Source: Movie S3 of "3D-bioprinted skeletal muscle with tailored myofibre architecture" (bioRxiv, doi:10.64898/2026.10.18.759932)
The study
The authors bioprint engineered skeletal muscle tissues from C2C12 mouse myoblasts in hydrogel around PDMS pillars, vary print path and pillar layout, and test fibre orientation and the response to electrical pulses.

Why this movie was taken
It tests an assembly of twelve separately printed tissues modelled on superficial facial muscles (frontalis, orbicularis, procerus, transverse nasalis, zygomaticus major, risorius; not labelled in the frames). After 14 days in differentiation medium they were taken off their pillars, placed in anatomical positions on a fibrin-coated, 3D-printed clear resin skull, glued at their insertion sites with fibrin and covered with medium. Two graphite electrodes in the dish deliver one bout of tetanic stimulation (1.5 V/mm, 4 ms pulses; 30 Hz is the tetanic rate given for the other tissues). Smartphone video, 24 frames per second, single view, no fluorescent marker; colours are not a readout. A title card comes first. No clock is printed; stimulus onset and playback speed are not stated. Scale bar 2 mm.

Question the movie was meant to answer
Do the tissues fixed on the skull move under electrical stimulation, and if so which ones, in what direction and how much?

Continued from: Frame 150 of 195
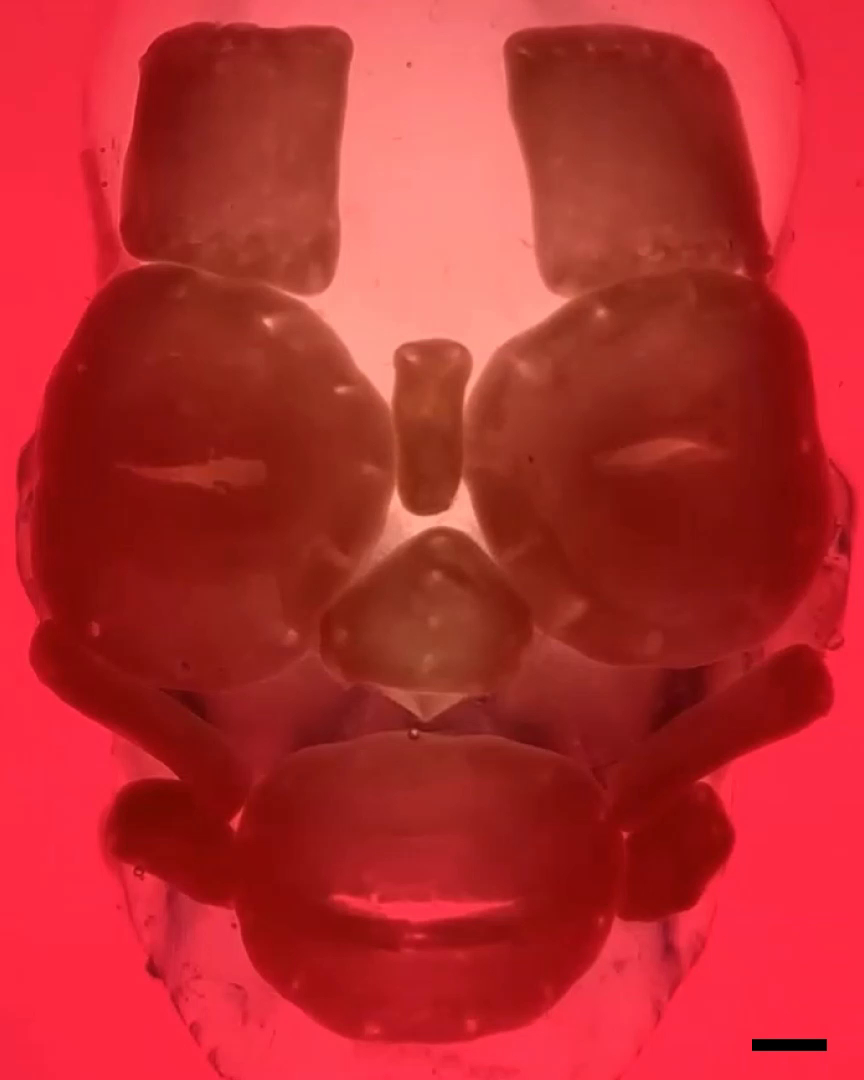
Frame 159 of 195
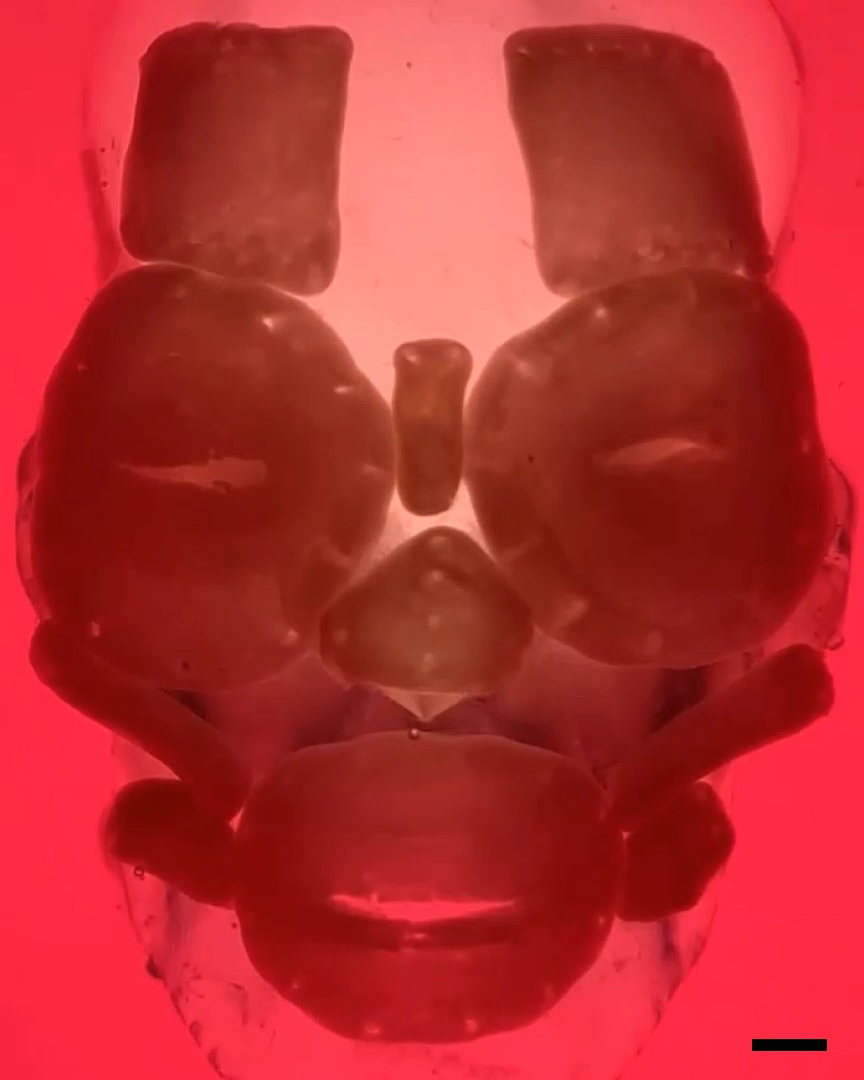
The engineered muscles are in the slow tail of relaxation over these nine frames, about 0.4 s of playback. The left zygomaticus lengthens by only another 0.02 mm, nasalis spreads by about 0.01 mm, and procerus, frontalis and the mouth rim shift less. The eye and mouth slits and risorius stay still.

The tissues have not come back to their starting outlines. The left zygomaticus remains about 0.07 mm short, a quarter of its peak shortening, and procerus, nasalis and the lower mouth rim keep roughly a quarter to a third of theirs. The right zygomaticus and left frontalis are nearly recovered.

Most cross-bridges have probably detached, with calcium largely returned to the sarcoplasmic reticulum. A fast release followed by slow creep fits viscous recovery of the gel, but slight slip at the glue or lingering active tension could leave the same remainder, and the motion alone cannot separate these. The absence of renewed shortening fits stimulation that has ended, and nothing suggests spontaneous twitching afterwards.

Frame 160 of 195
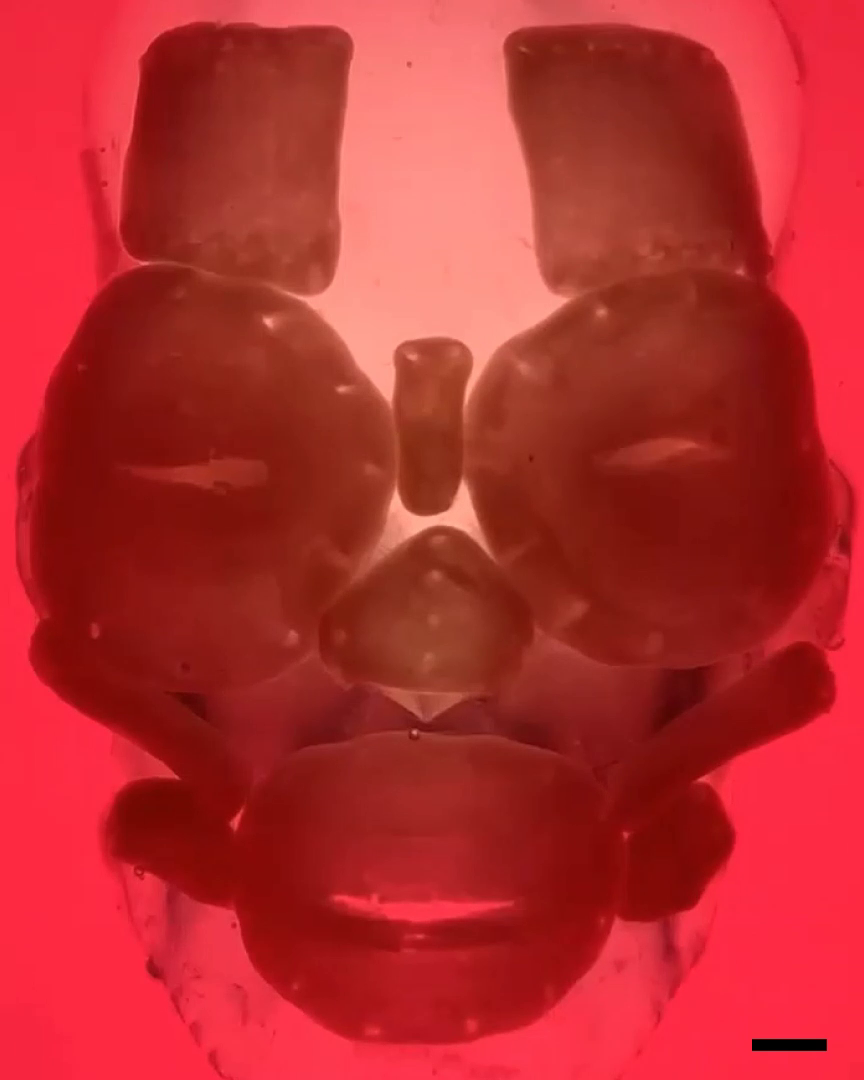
The engineered muscles do not complete their relaxation here, although they seem to. Within this single frame the left zygomaticus appears to lengthen by about 0.06 mm, its outer end moving outward and up. The top of procerus rises by 0.03 to 0.04 mm, and the nasalis corners and the lower mouth rim jump outward. Every tissue lands on the outline it had in the opening still, so the movie has most likely gone back to that picture.

A recovery this abrupt would also be odd biology: it would have to follow a slow creep of only 0.02 mm over the nine frames before, and end at the start position in all tissues at once. No second release of cross-bridges, late calcium clearance or sudden gel recoil should be read from it.

The last state actually recorded is therefore the one just before the jump. There the left zygomaticus still held about a quarter of its peak shortening, with smaller remainders in procerus and nasalis. Whether those would have faded by viscous recovery, or stayed as slip at the glue, is not shown.

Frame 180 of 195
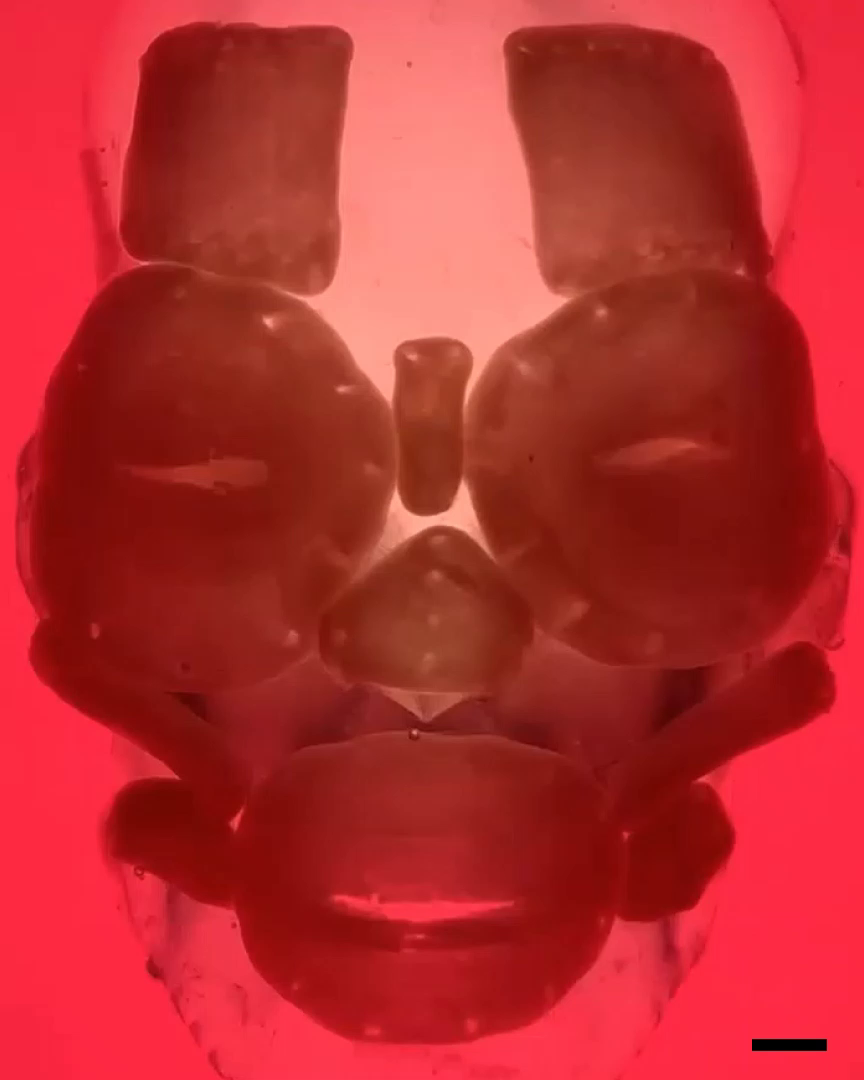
The engineered muscles give no new information over these 20 frames, about 0.8 s of playback, because the opening still is held on screen. The zygomaticus straps, procerus, nasalis, frontalis, rings and risorius all sit exactly where they did before the contraction.

This pause therefore cannot show that the tissues stayed relaxed, that they recovered fully, or that no twitch followed. The remaining shortening in the left zygomaticus, procerus and nasalis at the end of the live recording could have crept away as the gel recovered, or persisted if the glue had given slightly.

The response on record remains one bout of shortening, hold and partial return. It was largest in the left zygomaticus, smaller in the right one, frontalis, procerus, nasalis and the ring rims, and scarcely visible in risorius. Little movement does not show that risorius myotubes failed to fire, since firm anchorage could hide their tension.

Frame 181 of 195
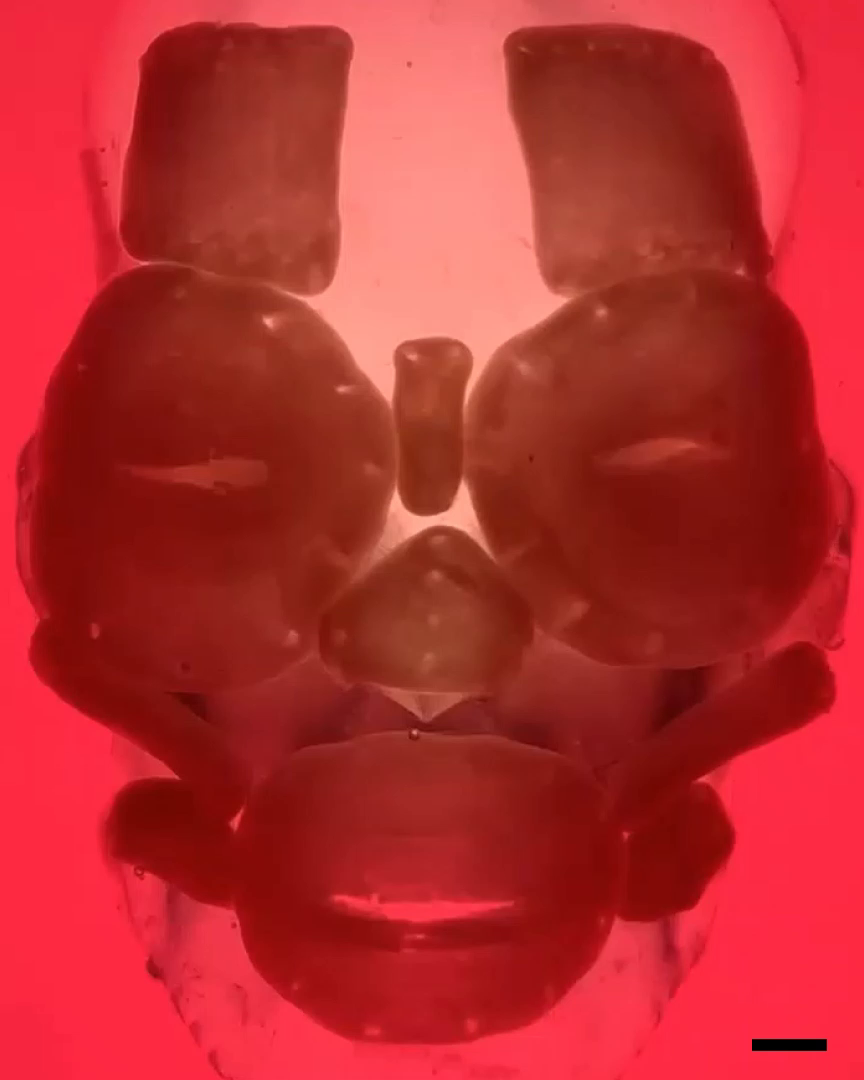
The engineered muscles do not change over this single frame, about 0.04 s of playback, and none could be seen to, since the opening still remains on screen. The zygomaticus beneath the eye ring, the risorius, nasalis and the slits keep the outlines they had before the contraction.

This frame says nothing about calcium, cross-bridges or passive tension after the bout, and neither rest nor a second contraction can be inferred from it. The evidence for how far the tissues relaxed ends with the slow, incomplete return recorded earlier.

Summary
The engineered muscles act as separate contractile units. With no motor nerves, the electrode field presumably depolarises their C2C12 myotubes directly, releasing calcium and driving sarcomere shortening against gel and fibrin anchorage.

After the title card, one still picture is held until about frame 110, so the live baseline is short (frames 110–126), and the muscles are quiet in it. Shortening starts at frame 127 (5.3 s of playback), makes about two thirds of its travel by the next frame and peaks near frames 131–135 (about 5.5 s). Zygomaticus, frontalis, procerus, nasalis and the ring rims start together. They stay shortened until frame 144 while giving back roughly 10–30%, which fits summed tetanic force with some fade better than one twitch. From frame 145 (6.0 s) all release together; about two thirds of the left zygomaticus shortening is gone by frame 150, then creep is slow. At frame 159 (6.6 s), the last live view, it still keeps about a quarter. From frame 160 the movie shows the opening still again, so that step and the later quiet are not recovery. The shortening was active and largely reversible; full return is not shown. Calcium handling and cross-bridge cycling are inferred.

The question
Partly answered. Most tissues move: compare frames 118, 133 and 159. The left zygomaticus moves most, its outer end travelling about 0.25 mm inward and down toward the mouth; the right moves about 0.1 mm. The left frontalis lowers its upper edge by about 0.1 mm, and the right frontalis lifts its lower outer corner by about 0.1 mm. Procerus lowers its top by about 0.1 mm. Nasalis draws both lateral corners medially by 0.06–0.1 mm. The lower rim of the mouth ring rises by about 0.08 mm and the eye-ring rims move in by 0.04–0.08 mm, without clear slit closure. Risorius moves at most about 0.03 mm, on the left only. Stimulus onset is not marked and one bout is seen, so the electrical cause is inferred from simultaneous onset and release. Playback speed is unstated, so durations are playback time. Force is not measured.

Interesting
1. Zygomaticus pulls in its outer end, whereas in a face it arises from the zygomatic bone and moves the mouth corner (PMC12194095). The left frontalis likewise lowers its upper edge, though in life frontalis arises from the galea and raises the brow (PMC11909105). Gluing at the insertion sites may have fixed the end that normally moves. The movement is fairly certain, the cause less so. Gluing the origin and freeing the insertion should reverse it.

2. Anchorage probably limits movement more than weak muscle does. Peak shortening here is only about 1–4% of tissue length, and uneven: about 4% in the left zygomaticus but 1–2% in the right, whose outer end touches the eye ring. In the authors' free-standing layout (Movie S2) the left zygomaticus shortens by about 12%, and the rings and risorius visibly contract. In Movie S4 a partly anchored right frontalis lifts its lower edge by 1 mm or more. The preparations may differ. Freeing and re-gluing the same tissue, with force sensors, would test this.

3. Relaxation has a fast release and a slow tail, and nasalis lags frontalis. Slow calcium clearance, viscous gel recoil or slight glue slip could explain the remainder. Confidence is moderate for the tail and low for its cause. Longer uncompressed high-speed recording with a stimulus marker and calcium reporter, with and without SERCA inhibition, would separate these; passive stretch-release under a myosin inhibitor would isolate the gel.

